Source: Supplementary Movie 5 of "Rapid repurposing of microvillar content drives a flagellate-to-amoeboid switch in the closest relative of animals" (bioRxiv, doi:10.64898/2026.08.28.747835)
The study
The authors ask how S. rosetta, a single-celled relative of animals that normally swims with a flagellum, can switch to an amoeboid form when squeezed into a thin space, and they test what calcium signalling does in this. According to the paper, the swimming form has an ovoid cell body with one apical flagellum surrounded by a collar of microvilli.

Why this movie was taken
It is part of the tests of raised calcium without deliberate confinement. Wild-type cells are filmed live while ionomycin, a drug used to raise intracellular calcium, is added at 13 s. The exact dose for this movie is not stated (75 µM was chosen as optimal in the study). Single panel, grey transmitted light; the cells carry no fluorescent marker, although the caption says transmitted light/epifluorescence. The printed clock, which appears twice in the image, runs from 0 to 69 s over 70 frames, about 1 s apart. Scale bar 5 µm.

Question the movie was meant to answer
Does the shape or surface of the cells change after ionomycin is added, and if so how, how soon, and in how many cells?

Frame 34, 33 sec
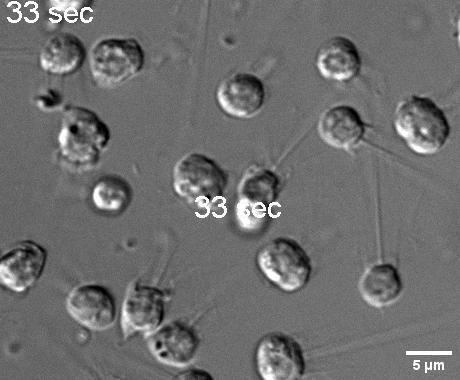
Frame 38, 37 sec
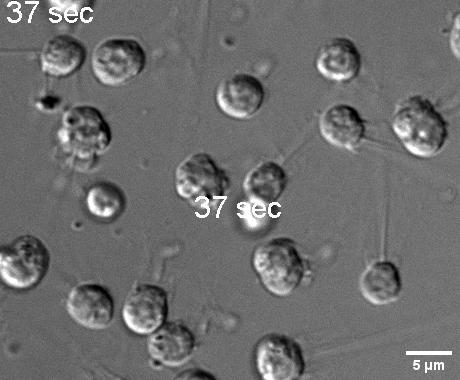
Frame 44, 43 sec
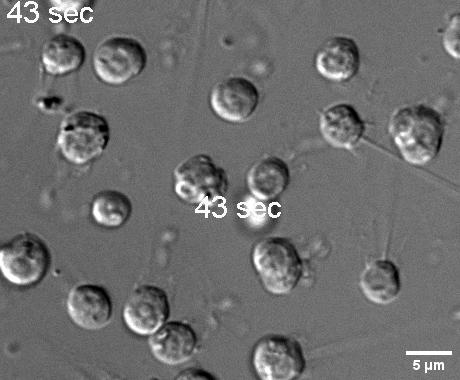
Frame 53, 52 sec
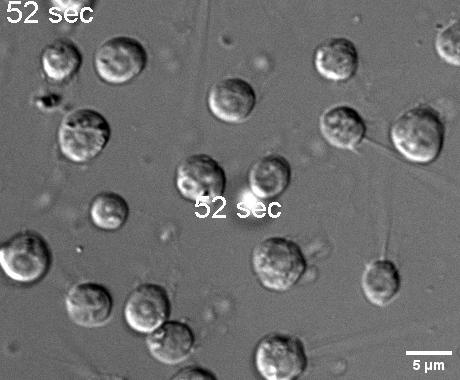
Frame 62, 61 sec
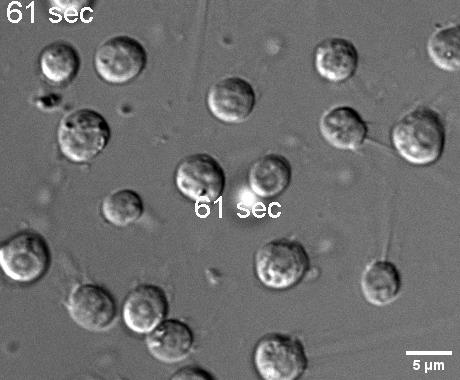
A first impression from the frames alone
Arrested flagella thicken, bend, break into pale beads and come free instead of simply retracting. Seen: single straight apical extensions become pale and thick, then bend (middle trio about 32-36 s, right trio 1-2 s later, central pair after about 39 s, left trio about 58-61 s). They turn into beads or sausage-shaped bodies, several of which later drift off. Known: calcium triggers flagellar severing in some algae, and the confinement response of this species is described as flagellar retraction. Inference: calcium overload may collapse the axoneme inside its membrane or sever the flagellum and let the membrane vesiculate. That would be a different route of flagellar loss from retraction. Ionophore toxicity is a plausible alternative.

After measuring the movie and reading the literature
Calcium drug makes choanoflagellate flagella bead and detach
After a drug floods choanoflagellate cells with calcium, some flagella shorten within seconds, swell into soft beads and come off, whereas the one flagellum followed in a squeezed, undrugged cell shortened more slowly and shed nothing.

No solvent-only movie and no ionomycin movie with a tubulin or membrane marker is available. What follows is seen as shape over time; cause and mechanism are untested.

A choanoflagellate swims with one flagellum inside a collar of microvilli. The source paper argues that raised calcium turns the cell amoeboid, with collar material taken into the body, and says the flagellum retracts.

In the wild-type ionomycin movie, 3 of 4 rods that could be followed without doubt do something else. A straight rod with a basal knob turns pale and short, bends into a sausage, parts from the cell and becomes beads. The fourth stays straight to the end. Two more cells are ambiguous, including the left trio cell of the first reader.

Movie 7, from another strain, shows 3 more clear cases and at least one rod kept. One was measured: 9.9 to 5.5 µm in four seconds, with hooks and beads at the tip and a straight shaft, then a pause, then pale beads that drift away. The marks are by hand and tilt is not controlled. Movie 4 shows shortening with terminal beads, but bacteria hide the end. Movie 6 does not show it and contains an unexplained long filament.

In none of the 6 clear cases is an intact rod released, so algal-type severing is unlikely as the first step. Loss of the axoneme from the tip inside a membrane that then beads and pinches off fits best. An axoneme coiled inside the sausage fits almost as well in this kind of image.

The natural response looks different. In Movie 8, under confinement without the drug, one flagellum shortens from about 20 to 5-6 µm over 100 s, with a knob growing at its base and nothing shed. That favours a drug-driven route, as do the later swelling of one converting cell, lysed cells, and the 100 µM dose labelled in Fig. S5. On the other side, Fig. S3B, repeated in Fig. 3C, shows two unmentioned tubulin-positive bodies above a cell that had lost its flagellum, apparently without ionophore. It is one cell, and Fig. 1P shows none.

Nearest opened work describes retraction in this species and whole-cilium shedding with calcium in mammalian cells. What is left as new is the order and speed: shortening and beading first, release after. It may matter mainly as a caution that ionomycin does not reproduce the flagellar part of the switch, although the paper says it recapitulates all features. Labelled tubulin and membrane, with solvent and confinement side by side, would decide.

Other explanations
1. Calcium-triggered severing of an intact axoneme (about 10% as first step). For: the base does part from the cell; calcium-induced deciliation is well known. Against: 0 of 6 clear cases release a straight rod. A long curved filament sweeps past in Movie 6 after the drug; it may belong to an unseen cell or be a free intact flagellum, so this stays open.
2. Intact axoneme folded or coiled inside the membrane (about 20%). For: tip hooks in Movie 7; tubulin in the S3B bodies. Against: straight proximal shaft. DIC cannot separate this from depolymerization.
3. Fused collar microvilli (about 8%). Against: single central rod of 10 µm with a basal knob and separate collar lines.
4. Focus change or drifting debris (about 7%). Against: frame-by-frame conversion at different times, with another rod unchanged. For: drifting particles are plentiful.

Relevance question, compatible with any of these: ionophore toxicity. For, and stronger after the recheck: 1 of 3 converting Movie 7 cells later swells into a pale sphere; ghosts appear in Movies 4 and 7; Fig. S5 labels its ionomycin panel, the myosin experiment, as 100 µM; confinement in Movie 8 did not shed. Against: the other converting cells stay intact to the end of what was viewed. About 65% that shedding is mainly a drug effect.

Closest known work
- PMC7895527 (passages opened), nearest: same species; confinement makes most cells retract the flagellum within minutes and it regrows. Same: flagellar loss in the switch. Different: retraction, no ionophore; no beads or shedding in the passages read.
- PMC6699714 (passages opened): mammalian cilia mostly shed whole; ionomycin and dibucaine cause cilium loss; shed fragments contain tubulin; quotes Chlamydomonas resorption at 0.3-0.7 µm/min. Different: primary cilia, intact release, apparent fragments read as motion artefact.
- PMC5068960 and PMC7358129 (abstracts only): Chlamydomonas deflagellation through TRP channels, partly blocked by ruthenium red in one.
- PMC11724091, PMC9438925 (abstracts only): ciliary vesicle shedding.

Left as new: in a choanoflagellate under ionophore, shortening and beading come before release, within seconds. No paper found on this, but only open titles and abstracts were searched.

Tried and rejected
- Severing of an intact rod as first step: 0 of 6 clear cases.
- Focus artefact: a neighbouring rod stays unchanged.
- Left trio cell as a clean example: downgraded.
- Shaft-width curve and blob count: too weak to carry weight.
- Movie 6: collar hides the flagellum; passing filament unexplained.
- Movie 2 sphere: origin not traced among bacteria.
- Extension of shedding to natural confinement: my first draft leaned this way; Movie 8 at high zoom speaks against it, so withdrawn.

